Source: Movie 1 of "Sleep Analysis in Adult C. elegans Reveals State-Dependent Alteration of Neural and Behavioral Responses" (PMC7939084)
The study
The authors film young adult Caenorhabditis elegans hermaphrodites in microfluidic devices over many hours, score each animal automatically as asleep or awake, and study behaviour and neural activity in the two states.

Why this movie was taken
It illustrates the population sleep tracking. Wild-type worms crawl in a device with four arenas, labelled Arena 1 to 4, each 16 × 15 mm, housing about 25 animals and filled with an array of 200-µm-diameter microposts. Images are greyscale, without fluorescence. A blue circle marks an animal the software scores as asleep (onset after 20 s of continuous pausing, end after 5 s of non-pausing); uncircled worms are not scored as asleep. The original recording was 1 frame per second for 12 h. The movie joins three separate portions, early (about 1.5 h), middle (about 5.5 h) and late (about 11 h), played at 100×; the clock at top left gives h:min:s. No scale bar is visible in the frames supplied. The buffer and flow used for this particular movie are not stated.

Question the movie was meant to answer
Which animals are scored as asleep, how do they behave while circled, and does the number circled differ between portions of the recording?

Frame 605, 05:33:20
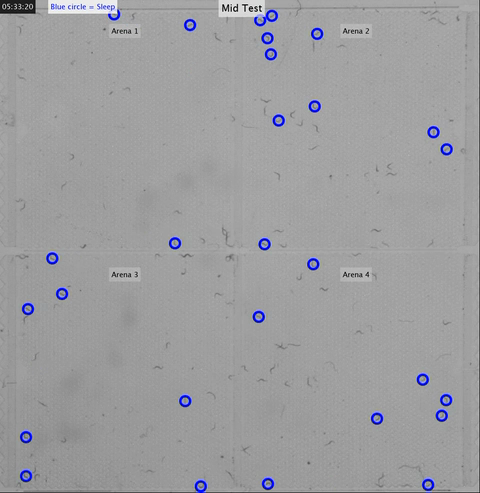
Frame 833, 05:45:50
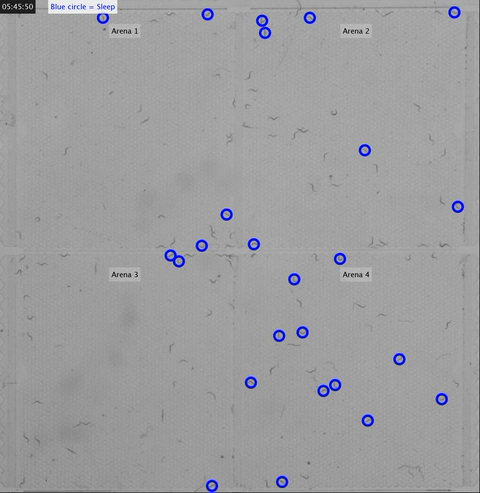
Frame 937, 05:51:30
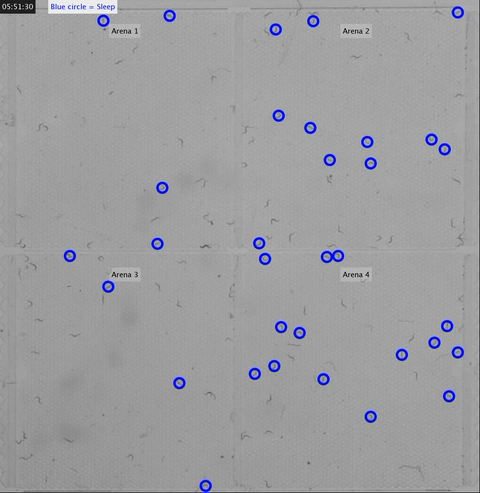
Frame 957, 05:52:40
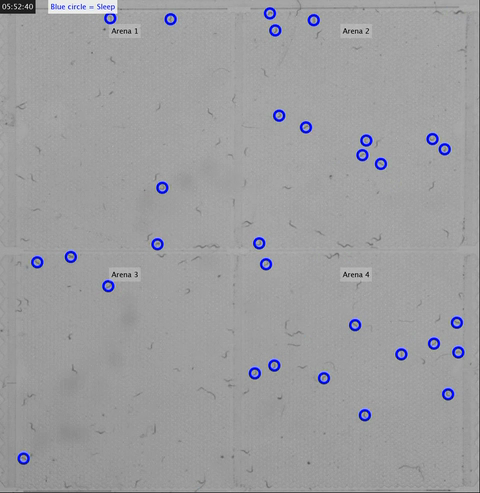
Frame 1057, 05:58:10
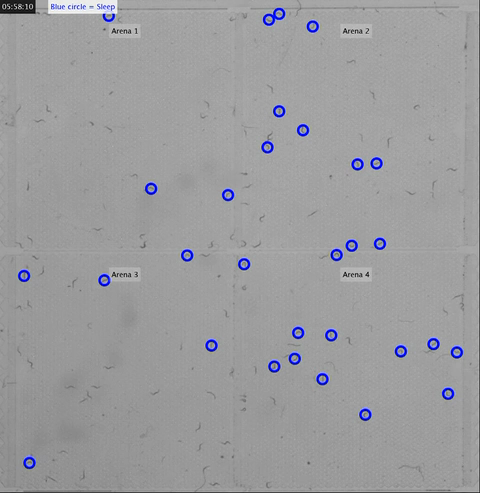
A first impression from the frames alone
The sleep zone moves toward the shared wall from the middle to the late portion. In the middle portion many Arena 2 sleepers lie along the upper wall and mid-arena, and most Arena 4 sleepers lie in its middle and lower half. In the late portion Arena 2's sleepers are mostly in its lower half and Arena 4's mostly in its upper and middle parts, with the lowest strip of Arena 4 nearly free of marks. The worms cannot cross the wall, so matching shifts in opposite directions suggest a field shared across the device, such as oxygen, temperature, flow, humidity or light, rather than social attraction within one arena. Uncircled worms also gather in lower Arena 2, so the shift may be in where worms stay rather than where they fall asleep.

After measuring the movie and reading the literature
Sleeping worms sit nearer one wall late on
In one 12-hour recording, sleeping worms in the two right-hand chambers lay closer to the wall between them late on than at mid-recording, but this rests on about 25 lasting resting places per chamber, is absent in the two left-hand chambers along the same wall line, and awake worms moved part of the way too, so no cause can be named.

What cannot be tested comes first: there is one recording, no measured oxygen, flow or temperature, and no worm identities. The proposed shared field is therefore untested.

The displacement is in the pixels, in 2 of 4 arenas. From shared wall (0) to outer edge (1), the average circled worm went from 0.55 to 0.30 in Arena 2 and from 0.44 to 0.30 in Arena 4 between about 5.5 h and 11 h. The frame did not move and no frames repeat. The first reader overstated Arena 4: 60% of its mid-portion sleep was already in its upper half, and its lowest fifth was already sparse.

It is weaker than it looks. A sleeping worm is re-circled at almost the same spot for much of each 33-minute portion, so hundreds of bouts reduce to about 25 lasting sites per arena. Those in the near half went from 15/22 to 21/25 and from 16/24 to 23/27, pooled p = 0.057. Weighting sites by time gives p of about 0.02-0.06 per arena and 0.005 jointly, weakening to 0.02-0.05 without wall sites. The arenas were chosen after looking; all four together give p = 0.15. Arenas 1 and 3, on the same wall line, do not shift (p = 0.67). Nor is it a steady 12-hour drift in both: Arena 4's early bouts were already as near the wall as its late ones. A placebo test towards the vertical wall is flat.

Awake worms moved part of the way: -0.10 in Arena 2 and -0.07 in Arena 4. Awake occupancy alone reproduces about 40% of the sleepers' shift. The sleepers went further than awake worms, clearly in Arena 2 and marginally in Arena 4, which counts against a pure 'where worms stay' account. My first figure of 60% included sleepers in the occupancy and is withdrawn. Sleep entry rose most near the wall but also far from it, while waking rates near the wall hardly changed; the overall rise in entry is the paper's own result (Fig. 2).

A cue near the outlet, drawn on the midline at the right, is possible, since stopped flow and hypoxia promote sleep. The paper never plots sleep by position (Figs 1-5). The nearest published idea opened is greater sleep of npr-1 mutants in borders and aggregates.

My reading: a modest displacement in one run, partly of awake worms too. 'The sleep zone moves', and any shared field, go beyond the evidence.

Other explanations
1. Local cue near the outlet-side midline (oxygen, flow, temperature) raising residence and sleep: about 22%. For: both right-hand arenas shift; sleepers exceed awake worms; the only outlet is drawn at the right on the midline; no-flow and hypoxia promote sleep (Figs 3-4). Against: nothing maps any cue; Arenas 1+3 do not shift; Arena 4's early sleepers were already as near.
2. Chance alone, few long-lived sites, arenas and portions picked after looking: about 18%. For: count tests p = 0.06-0.30; all four arenas p = 0.15; Arena 2 p = 0.14 without edge sites. Against: Arenas 2+4 jointly p = 0.005; placebo axis flat.
3. Illumination or detection bias: under 5%. For: lower left darkens late (150.8 to 138.4) while upper right is stable (164.1 to 163.0); fewer worms are detected late in Arena 2 (about 32 to 22-27). Against: darkening is diagonal, not about the wall; circles are the authors' own tracking.
4. Wall-following or gathering within an arena: not excluded, may contribute. Awake worms line the walls from the start (Arena 4 nearest tenth, 6.5 blobs per frame early), and the joint result weakens to p = 0.048 without wall strips.
5. Carried by flow while asleep: rejected; mean net movement in bouts of at least ~80 s is under 1 px.

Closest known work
Nearest: PMC6745490 (opened, passages): npr-1 mutants enter stress-induced sleep more when bordering or aggregating than when solitary, linked to oxygen avoidance. Same: sleep depends on where the worm sits. Differs: mutants on lawns, stress-induced sleep; wild type rarely aggregates.
PMC7939084 (opened): same device and movie; sleep rises with time, no flow and hypoxia; no spatial analysis.
PMC6834590 (opened, passages): adult sleep in microfluidic chambers depends on temperature, satiety and confinement; gentle flow increased sleep, oxygen depletion ruled out over short assays; no position map in the passages read.
PMC9293671 (opened, passages): single-worm protocol; behaviour called generally insensitive to flow rate.
Searches on spatial distribution, sleep location and self-made oxygen gradients found no match. Left as new: only a position map of sleep in one device, with an unreplicated shift in 2 of 4 arenas.

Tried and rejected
Bout-level significance rejected as pseudoreplicated (a check against 13). My own 60% occupancy share withdrawn as circular; awake-only occupancy gives about 40%. Plain site counts do not reach significance. Carry by flow during sleep rejected. Stage shift and duplicated frames rejected. Illumination drift found, but diagonal. Placebo axis flat mid to late. First segmentation run returned no output and was redone as a check. Awake counts are approximate: some worms missed or split, clumps merged, debris included; four filters gave similar awake shifts. Movie 2 cannot test the claim.

